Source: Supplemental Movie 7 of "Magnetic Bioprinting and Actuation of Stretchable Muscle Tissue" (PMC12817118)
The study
The authors load muscle precursor cells with iron oxide nanoparticles, use magnets to assemble them into scaffold-free, wrench-shaped tissues, clip these between two magnetic needles, and can stretch them during culture. They use mouse C2C12 cells and myoblasts derived from human induced pluripotent stem cells (M-hiPSC).

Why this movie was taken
It belongs to the functional tests of the human tissues. From the text, it shows a 3-day-old M-hiPSC tissue held at 100% stretch since day 1; which of the three cell lines is not stated for the movie. The tissue was detached from its needles before imaging and loaded with Fluo-4 AM, a calcium dye (greyscale, brighter when calcium rises). Single panel, spinning-disk microscope. The printed clock runs from 0 to 180 s; 361 frames, so about 0.5 s apart. Acetylcholine (ACh, final 1 mM), a neurotransmitter acting on skeletal muscle, is added about 1 min into imaging according to the methods; a red label reads "1mM ACh treatment". Scale bar 100 µm.

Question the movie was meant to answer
What do the calcium signal and the shape of the tissue do before and after acetylcholine is added?

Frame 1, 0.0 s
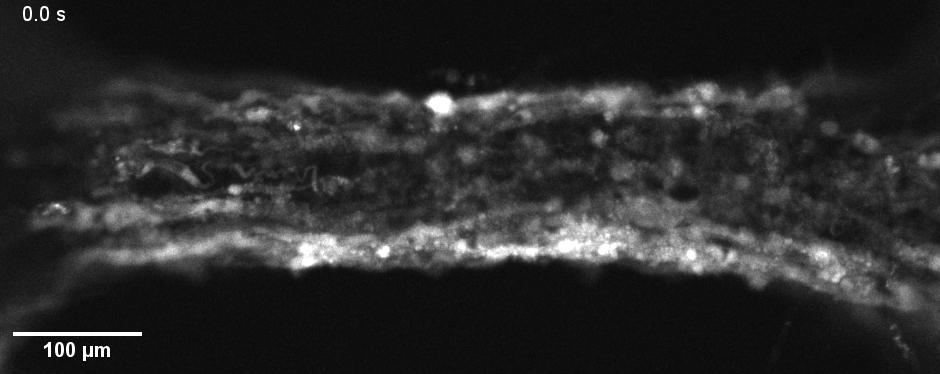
This strip of human muscle precursor cells was built without a scaffold, so cells and the matrix they make hold it together. Stretching probably helped them align and fuse into myotubes. In skeletal muscle, acetylcholine opens nicotinic receptors, which depolarise the membrane; voltage sensors then trigger ryanodine receptors to release calcium from the sarcoplasmic reticulum, and calcium binding to troponin lets myosin pull on actin. Adding acetylcholine tests how much of this chain works after three days. With the needles gone, the strip has lost their anchorage, so contraction could show as shortening or bending.

Before acetylcholine, the tissue shows a patchy baseline, and one frame cannot reveal whether cells fire spontaneously. Elongated, partly blurred strands run lengthwise along both margins, consistent with aligned myotubes or myoblasts, though fusion cannot be confirmed here. The interior is dimmer, with scattered rounded cells and dark gaps, one a sharp oval that may be a void or a nanoparticle clump. Because Fluo-4 is a single-wavelength dye, the brighter margins may reflect better loading, more cells in focus or less iron oxide absorption rather than higher calcium. The few very bright round bodies are probably stressed or dying cells with raised calcium, or dye-rich debris.

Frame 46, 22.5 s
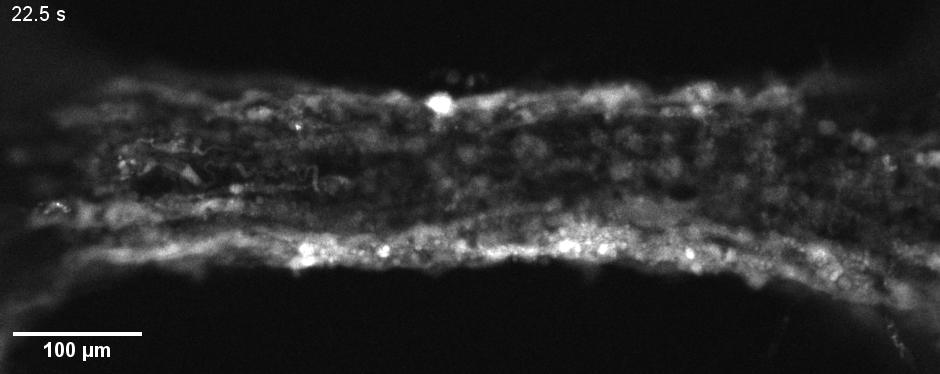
Before any acetylcholine, single cells raise and clear calcium on their own, while the tissue as a whole stays quiet. One rounded interior cell that was bright at the start has lost half its excess signal by 5 s and most of it by 10 s. Its neighbour, about 30 µm away, peaks at 4.5 s, falls by half by 12.5 s and needs some 30 s to settle. Near the opposite flared end another rounded cell peaks at 14.5 s and has halved by 20 s. No wave crosses the strip, so these cells act separately; the neighbouring pair could reflect signalling between cells or just coincidence.

Such clearance over many seconds is slow for a muscle twitch, where calcium usually falls within a fraction of a second. These are more probably signals of unfused myoblasts, fed by IP3-gated stores or calcium entry. Their rise and fall against steady surroundings argues against focus drift.

The elongated marginal strands show no clear transient, and nothing twitches. The strip does creep shorter, by about half a percent, which could be elastic recoil after detachment or low resting tension. The brightest round bodies stay bright, as expected of dying cells or debris.

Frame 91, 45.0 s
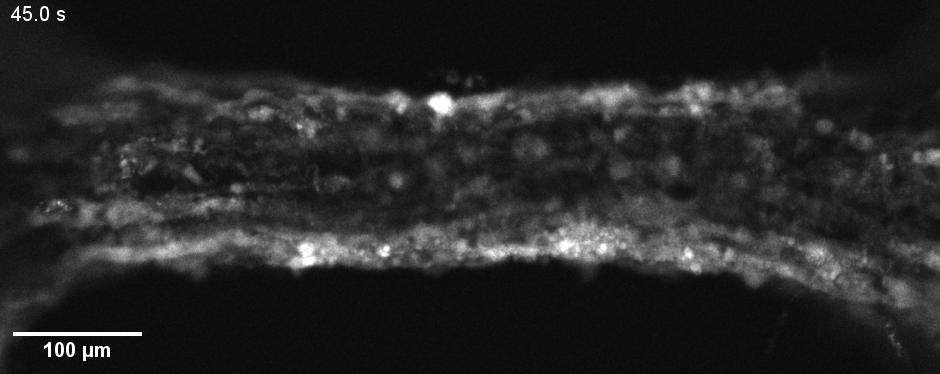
Still without acetylcholine, the tissue continues its sparse, cell-by-cell calcium activity, now with several kinetics. A rounded interior cell, indistinct at 41 s, reaches almost three times its resting signal by 44 s while its immediate neighbours stay dim. That isolation fits a rise within one cell, probably an unfused myoblast, rather than excitation spreading along a myotube.

Three small cells within about 70 µm along one margin also rise, at 35 to 37 s, and peak together at 40 s at roughly twice their resting signal; they decline only slowly to 45 s. Their shared timing suggests coupling or a common trigger, and the size of the rise makes a focus change an unlikely cause.

Two briefer signals appear near the end: an interior cell close to a flared end rises and collapses between 42 and 45 s, and one marginal cell peaks at 44.5 s. Events of 2 to 3 s are closer to excitable-cell behaviour, though still slow for a twitch.

The strip has crept about 1% shorter since the start, with no twitch and no wave. Any acetylcholine response must therefore be judged against a low but active baseline: scattered signals do not count, whereas a synchronous rise or a rapid shape change would.

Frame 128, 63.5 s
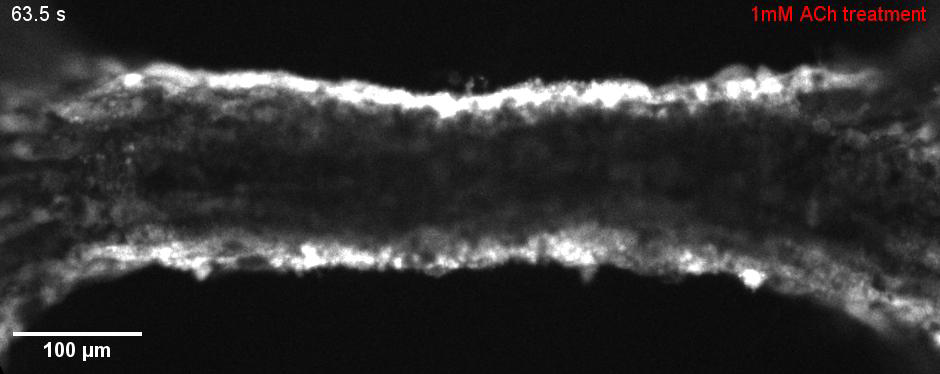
About three seconds after the acetylcholine label appears at 59.5 s, cells along both margins raise calcium together, the tissue-wide response that the baseline lacked. Until then activity stays isolated: one small cell near a margin rises from 51 to a peak at 54.5 s, and a rounded cell in one flared end spikes to almost four times its resting signal at 52.5 s and has halved a second later. The margins barely change up to 62 s, then brighten steeply, and by 63.5 s almost their whole length glows, one edge more strongly.

Acetylcholine is probably opening nicotinic receptors, with calcium coming from the sarcoplasmic reticulum, through the receptors, or both. In engineered human muscle bundles, the nicotinic blocker tubocurarine reduces both the calcium and the force response to acetylcholine (PMC4337710). Muscarinic signalling or the mechanical jolt of adding fluid could contribute here.

The interior darkens and loses its fine threads between 58 and 61 s, so the tissue or focus shifted. The marginal brightening follows that shift, which favours a real calcium rise, but the interior's silence is uninterpretable. Surface projections about 430 µm apart have closed by less than 1%, so contraction is not yet established.

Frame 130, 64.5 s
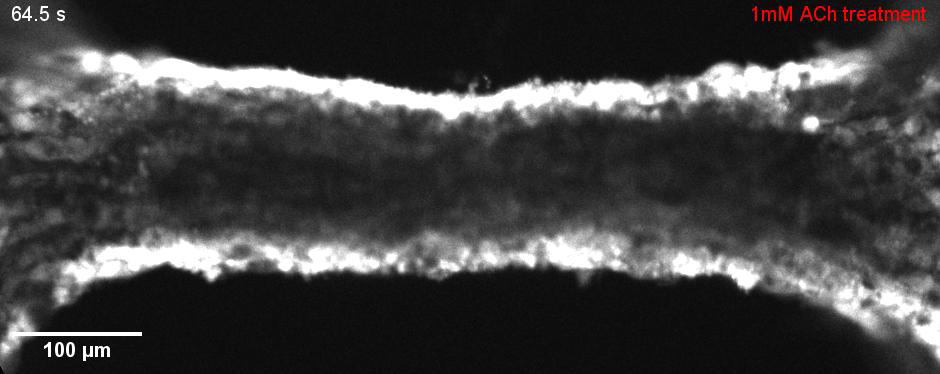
The tissue now begins to shorten while calcium keeps rising, the first convincing contraction. Surface cells near opposite ends of one margin move toward the middle while the waist stays almost still. Cells about 430 µm apart draw roughly 3% closer within a second. Whole-tissue drift would carry both ends the same way, though out-of-plane bending could add apparent shortening.

Movement following the marginal calcium rise fits myosin pulling on actin in developing myotubes or myoblasts. Because this is far from a brief twitch, continued receptor activation and asynchronous recruitment of cells probably sustain it; slower non-muscle myosin could contribute.

Recruitment is staggered: by 64 s, rounded cells at one end and an interior cell near the other have switched on, and by 64.5 s bright signal extends into the flared ends of the opposite margin. Different drug arrival times or cell-to-cell spread could explain this. The deep interior remains dim, while saturated margins conceal how high their calcium climbs.

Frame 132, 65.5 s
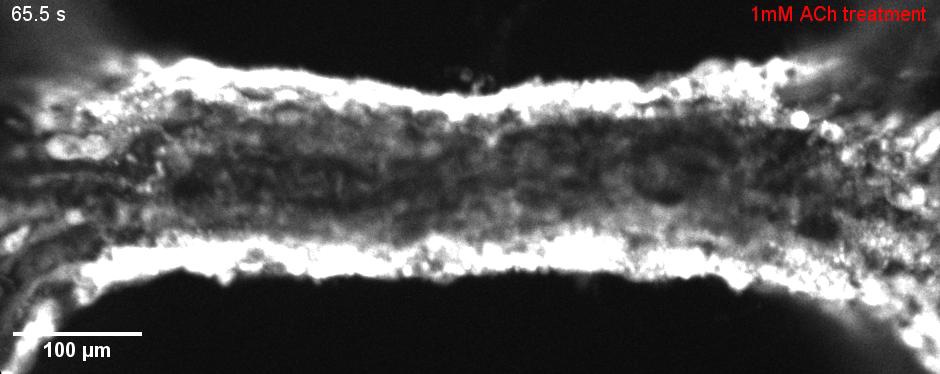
The tissue is contracting along its length, and calcium is rising in more of its cells. Two surface projections near opposite ends of the less bright margin close from about 414 to 398 µm, roughly 4% in one second, in two similar half-second steps. Both ends still converge on a nearly still waist, so shortening now shows on both margins. This steady pull, slightly faster than before, fits myosin activity summed over many cells rather than one synchronous twitch.

Recruitment reaches the flared ends. An oval cell at one end brightens progressively, and between 65 and 65.5 s many rounded cells at the other stand out, some as rings around dark centres, perhaps nuclei, vacuoles or iron clumps. The weaker margin also saturates along most of its length. The interior brightens too, but its texture sharpens in the same half second, so contraction has probably carried different cells into focus; how much of that gain is calcium remains uncertain.

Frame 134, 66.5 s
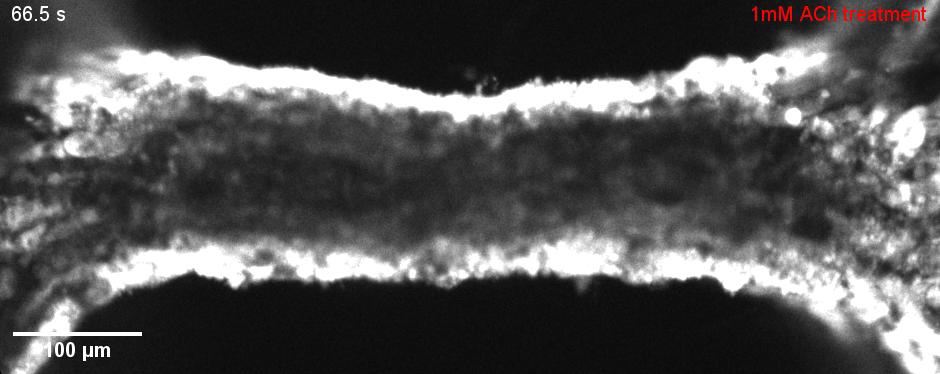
The tissue keeps contracting along its length, but a little more slowly. The two projections on the less bright margin close from about 398 to 385 µm, just over 3% in one second compared with about 4% in the second before. Both ends still converge on the nearly still waist, one moving about twice as far as the other. The slowing probably means that the working myosin is meeting growing resistance from compressed cells and matrix, or that recruitment is nearing its limit.

Calcium signals now diverge. Cells in the flared ends still brighten, including a rounded group beside the oval cell and a large cell at the opposite end, so recruitment probably continues there. The less bright margin loses some of its saturation while still shortening. That could be early calcium clearance, but the interior dims and blurs over the same steps, so tissue leaving focus is at least as likely. This quick reversal strengthens the view that the interior's earlier gain came largely from focus.

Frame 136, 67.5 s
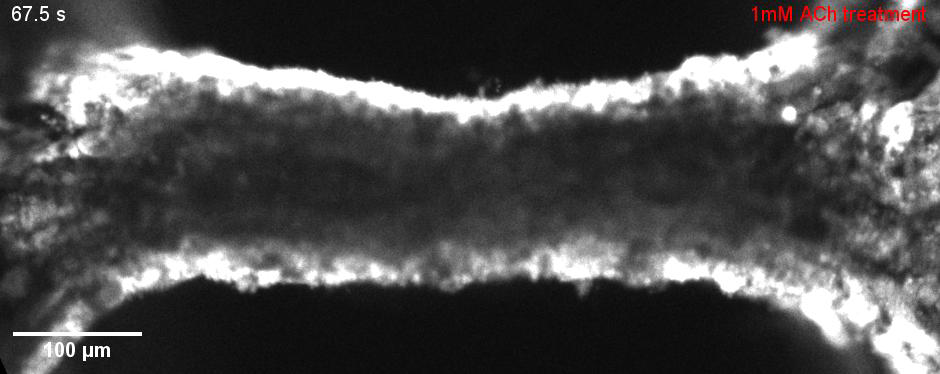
The tissue keeps shortening, but the pull slows further. The two projections on the less bright margin close from about 385 to 376 µm, roughly 2.4% in one second, with the second half-second step smaller than the first. Their total shortening since 64.5 s is now about 9%. Compressed cells and matrix are probably resisting more as the strip becomes shorter.

The middle barely moves, while one half draws in far more than the other; beyond the second projection, the flared end and its large bright cell also move inward. Myosin pull is therefore either stronger near the ends or met by less resistance there.

The less bright margin breaks into separate bright cells with dimmer gaps, and many rounded cells in the flared end fade, whereas the large cell in the other flared end stays saturated. The interior continues to lose texture, so tissue leaving the focal plane explains much of the fading. The margin's outer edge remains crisp, which leaves room for some calcium clearance there, but this frame cannot separate the two. Continued shortening suggests that enough calcium remains to keep myosin working, or that force lags behind calcium.

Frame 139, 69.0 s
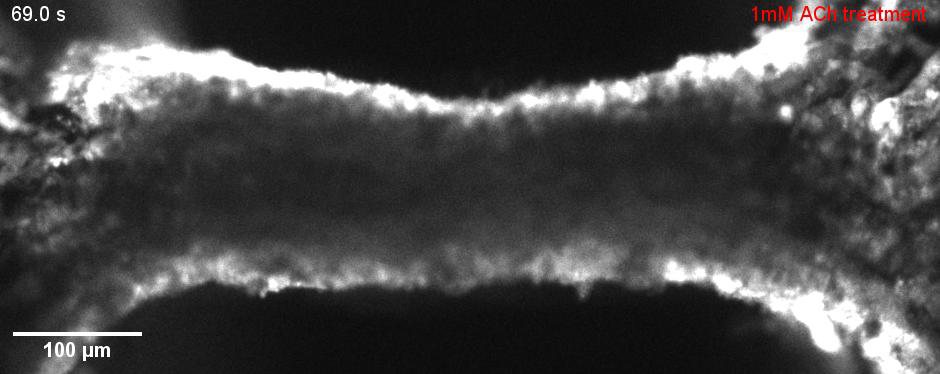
The tissue keeps contracting, more slowly, while its margins dim mainly because they are leaving the focal plane. The two projections on the less bright margin close from about 376 to 365 µm in 1.5 s, just under 2% per second, with nearly all the movement in one half. The large cell in one flared end also moves inward by roughly 7 µm, whereas a projection nearer the middle holds still. No part relaxes.

The less bright margin loses most of its saturation, and the other thins and dims near the waist. The interior loses almost all its remaining texture over the same steps, and the outline of the fading margin softens in the half where it dims most. The large cell, whose texture stays distinct, keeps its brightness. Cells that remain in focus therefore show no calcium fall, and this dimming cannot be counted as pumping or receptor desensitisation, although some clearance could be hidden in it.

Sustained calcium is enough to explain continued shortening. The falling rate probably reflects growing resistance from compressed cells and matrix rather than failing activation.

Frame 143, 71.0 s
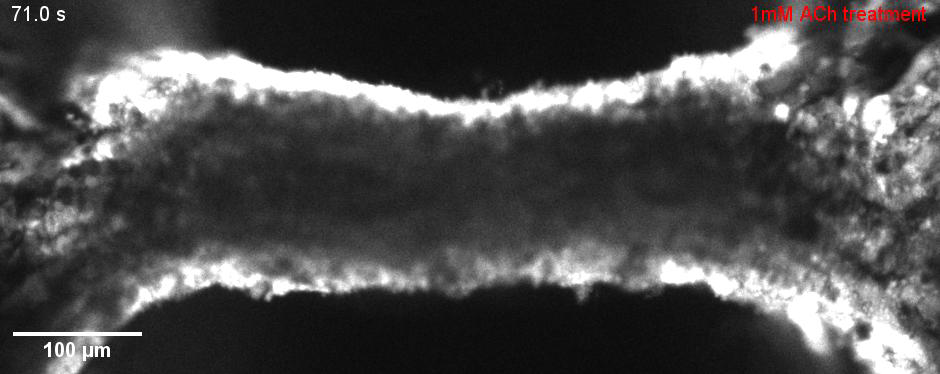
The tissue is still contracting, at a much slower rate, and calcium in the margins has not clearly fallen. The two projections on the less bright margin close from about 365 to 360 µm in two seconds, under 1% per second compared with about 2% before. Since 60 s they have drawn some 16% closer. Myosin pull is probably approaching balance with compressed cells and matrix. One end supplies most of the movement, while the waist gives little and no part relaxes.

Both margins fade a little more until 70 s, then brighten again by 70.5 s and stay bright. Cells in the flared ends brighten and gain detail in the same half second, so the tissue or the focal plane has probably shifted back. A second calcium rise is possible but not established. Recovery of the margins this quickly supports reading their dimming as loss of focus, and sustained calcium may simply still be driving the contraction.

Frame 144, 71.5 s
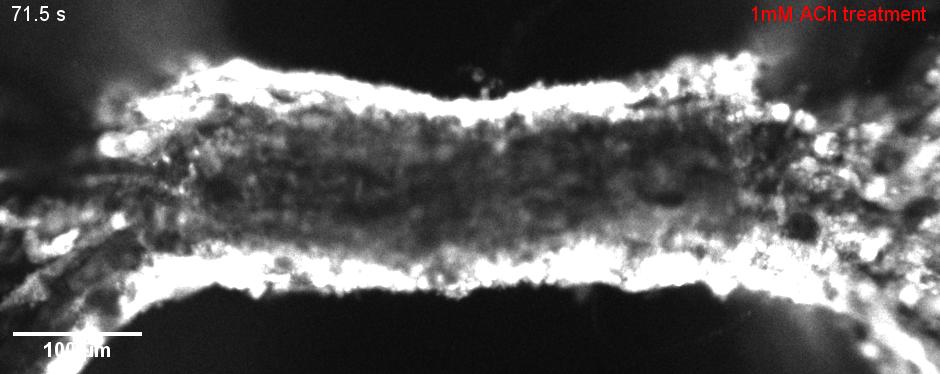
The optical plane through the tissue jumps in this half second, so most of the change is a new layer of cells rather than a new physiological event. At one flared end, the cluster of cells present at 71.0 s is replaced by a different set of rounded and elongated cells, too abruptly for a contraction running below 1% per second. Meanwhile the waist and several small projections on the less bright margin stay within a few micrometres of their places, so shortening has not visibly accelerated or reversed. The tissue may have bent or lifted as it contracted, or the operator may have refocused.

Both margins now saturate along almost their whole length. Focus may account for the increase, so a second calcium rise remains unproven, but the signal gives no sign of clearance. The interior regains some cell-scale texture yet stays far dimmer than the margins. It is only partly in focus, so blur, iron absorption, poor dye or drug penetration and lower calcium all remain possible reasons.

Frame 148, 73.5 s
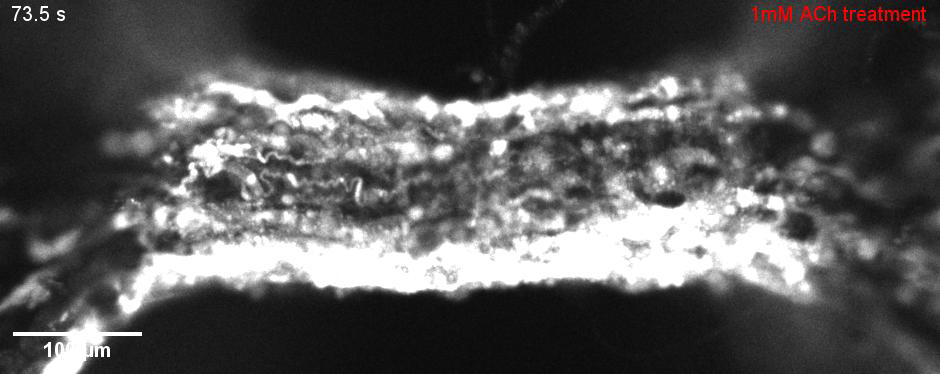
The contraction is close to a plateau, and the focal plane has returned to the interior layer imaged before acetylcholine, so the response can now be compared in the same cells. The wedge-shaped cell near one end and the oval void toward the other, 380 µm apart at 58 s, are now about 325 µm apart: this layer has shortened by about 15%. The void in one flared end and the cell at the opposite end close by at most a few micrometres in two seconds, with no relaxation.

The interior also responded. Around the wedge-shaped cell, a hooked thread and the oval void, local contrast is roughly 2.5 to 5 times its value just before acetylcholine. Haze from the bright margins would add background rather than contrast, so calcium has probably risen here too, although exact depth may contribute.

The plane entered gradually, then abruptly between 73 and 73.5 s, so the simultaneous blurring of flared-end cells and one margin is not calcium clearing.

The thin interior threads were already wavy before acetylcholine. Their stretch has shortened by about 14% with the tissue, so contraction probably tightened existing bends. They may be slender cells or matrix left slack when the stretched strip was detached.

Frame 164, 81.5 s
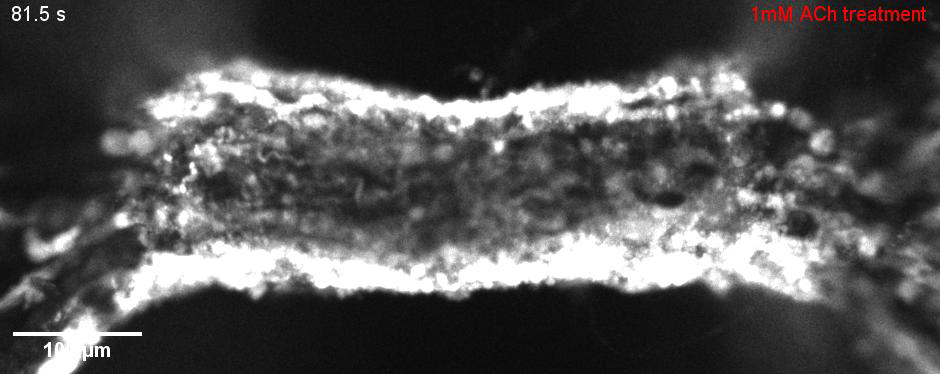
The tissue now holds its contraction: it neither shortens further nor relaxes over these eight seconds. The dark void in one flared end and the bright cell at the other stay about 530 µm apart, and interior landmarks keep their spacing to within a fraction of a percent. The wavy threads keep their tightened bends. This fits myosin still pulling against compressed cells and matrix, although slow recoil of the tissue could also preserve the shape.

Calcium is probably falling in the interior. Cells there fade progressively, most steeply by 76 s, and local contrast around the wedge-shaped cell, the hooked thread and the oval void drops by about half, or more for the thread, while staying above its level before acetylcholine. Pumping into stores and receptor desensitisation could cause this. The threads also soften while the less bright margin becomes more continuously bright, so slow drift or tilt of the focal plane contributes to both changes. The margins' persistent saturation suggests that calcium remains elevated there, enough to support the hold.

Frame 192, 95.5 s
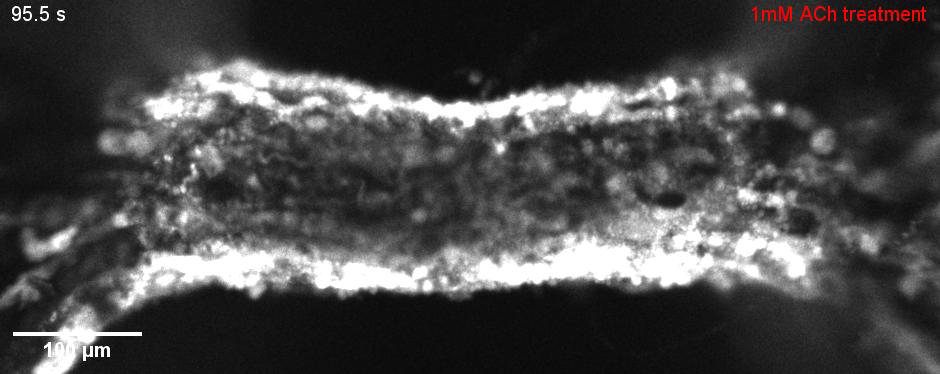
Calcium is now probably falling along both margins while the tissue stays shortened. The fade is gradual over 14 s, and saturated stretches break up into separate bright cells with dimmer gaps, including in a flared end and along the strand leaving the opposite end. The dark voids and nearby cells keep their positions and mostly their sharpness, so focus is a weaker explanation than in the earlier dips. Bleaching alone is also unlikely: the brighter margin fades about two to five times faster than it did before acetylcholine, and the other margin, which did not fade then, now does. Several isolated round cells fade less than the margins. Pumping into stores and receptor desensitisation could both drive this clearance, and saturation could have hidden an earlier start.

The void and the opposite end cell remain about 530 µm apart, and the interior landmarks hold their spacing, so there is no relaxation. Enough calcium may remain for myosin to hold tension. Alternatively, force is already declining but, with the needles gone, little pulls the strip back to length. Unchanged shape therefore does not by itself prove active force.

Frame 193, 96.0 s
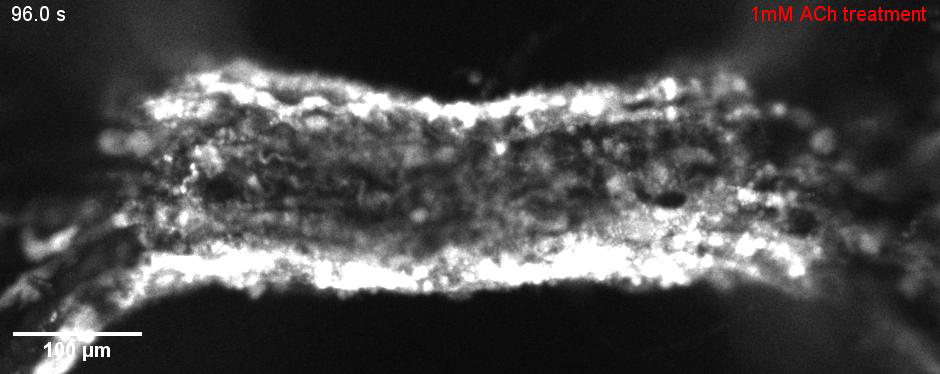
The tissue holds its shortened shape through this half second, and the change is a small step in focal depth, not a new calcium event. In the interior, the hooked thread and the small cells around it sharpen. At the same moment, the outer layer of the less bright margin and the rounded cells beyond both ends dim and soften. Calcium clearance would not sharpen one layer while blurring another, so this dimming should not be added to the slow marginal decline, which took 14 s with cells staying mostly sharp.

The step returns only part of the interior's lost brightness. The hooked thread and the wedge-shaped cell gain about a third in contrast, but remain well below their level at 73.5 s even though they are now clearly resolved. Focus therefore explains some of the interior fading since then, and falling calcium, with some bleaching, probably the rest.

The spacing of cells along the strip does not change measurably across the step, so there is neither relaxation nor renewed contraction. It also means that a small focal shift does not by itself mimic a change in tissue length.

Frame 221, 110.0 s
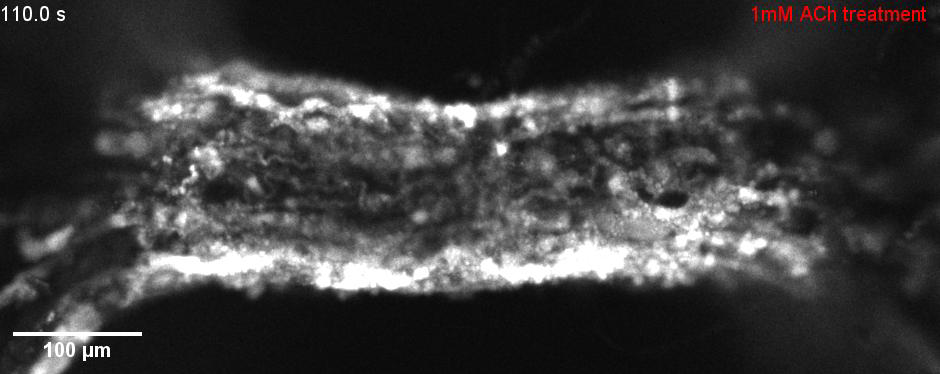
Calcium continues to fall along both margins while the tissue, for the first time, begins to lengthen very slightly. The fade is smooth over 14 s. The less bright margin loses most of its remaining saturation, and the other thins into separate bright stretches, with cells in the flared ends dimming too. Interior cells, including a curved elongated one near the oval void, mostly hold their brightness, as does a bright round cell near the waist. The outer edge of the less bright margin also softens, so focus drift probably exaggerates its loss. Recovery is probably driven by calcium pumping and receptor desensitisation.

One rounded interior cell near the waist brightens within about 3 s, peaks near 104 s and returns by 110 s while its surroundings stay steady. Single-cell calcium signals like those before acetylcholine are therefore possible again while the drug is present.

Across the whole strip, cells draw apart along its length by about half a percent, and the strip narrows by a similar fraction. This is small beside the roughly 15% contraction, but it reverses the earlier trend. Fading myosin force that lets compressed cells and matrix recoil is the simplest reading; residual force may still hold most of the shortening.

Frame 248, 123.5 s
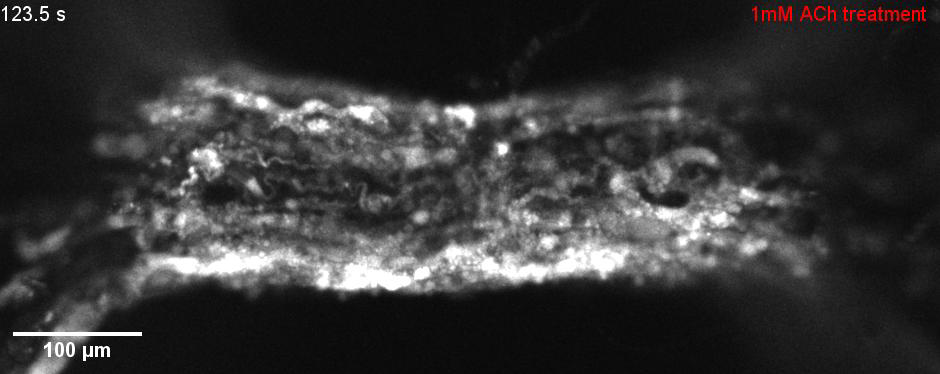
Calcium probably keeps falling in the margins about a minute after acetylcholine, while the tissue slowly gives back a little length. In the brighter margin, saturated stretches shrink toward both ends and individual cells become visible within them, whereas the part near the waist holds its brightness. That margin loses little sharpness, so pumping of calcium into stores or out of the cells remains the likely cause where it fades. The opposite margin also dims, especially beyond the waist, but it softens as the interior threads sharpen, so focal drift toward the interior explains part of that loss.

The curved cell near the oval void, steady until about 115 s, brightens by more than half by 123.5 s. Its sudden start while nearby cells stay flat fits a calcium rise in that cell, although drift through the focal plane could add to it. A briefer signal in a small interior cell near 119 s points the same way.

The strip lengthens by another half percent and narrows by as much, continuing the slow relaxation. Most of the shortening remains, so residual myosin force and passive retention of shape are both still possible.

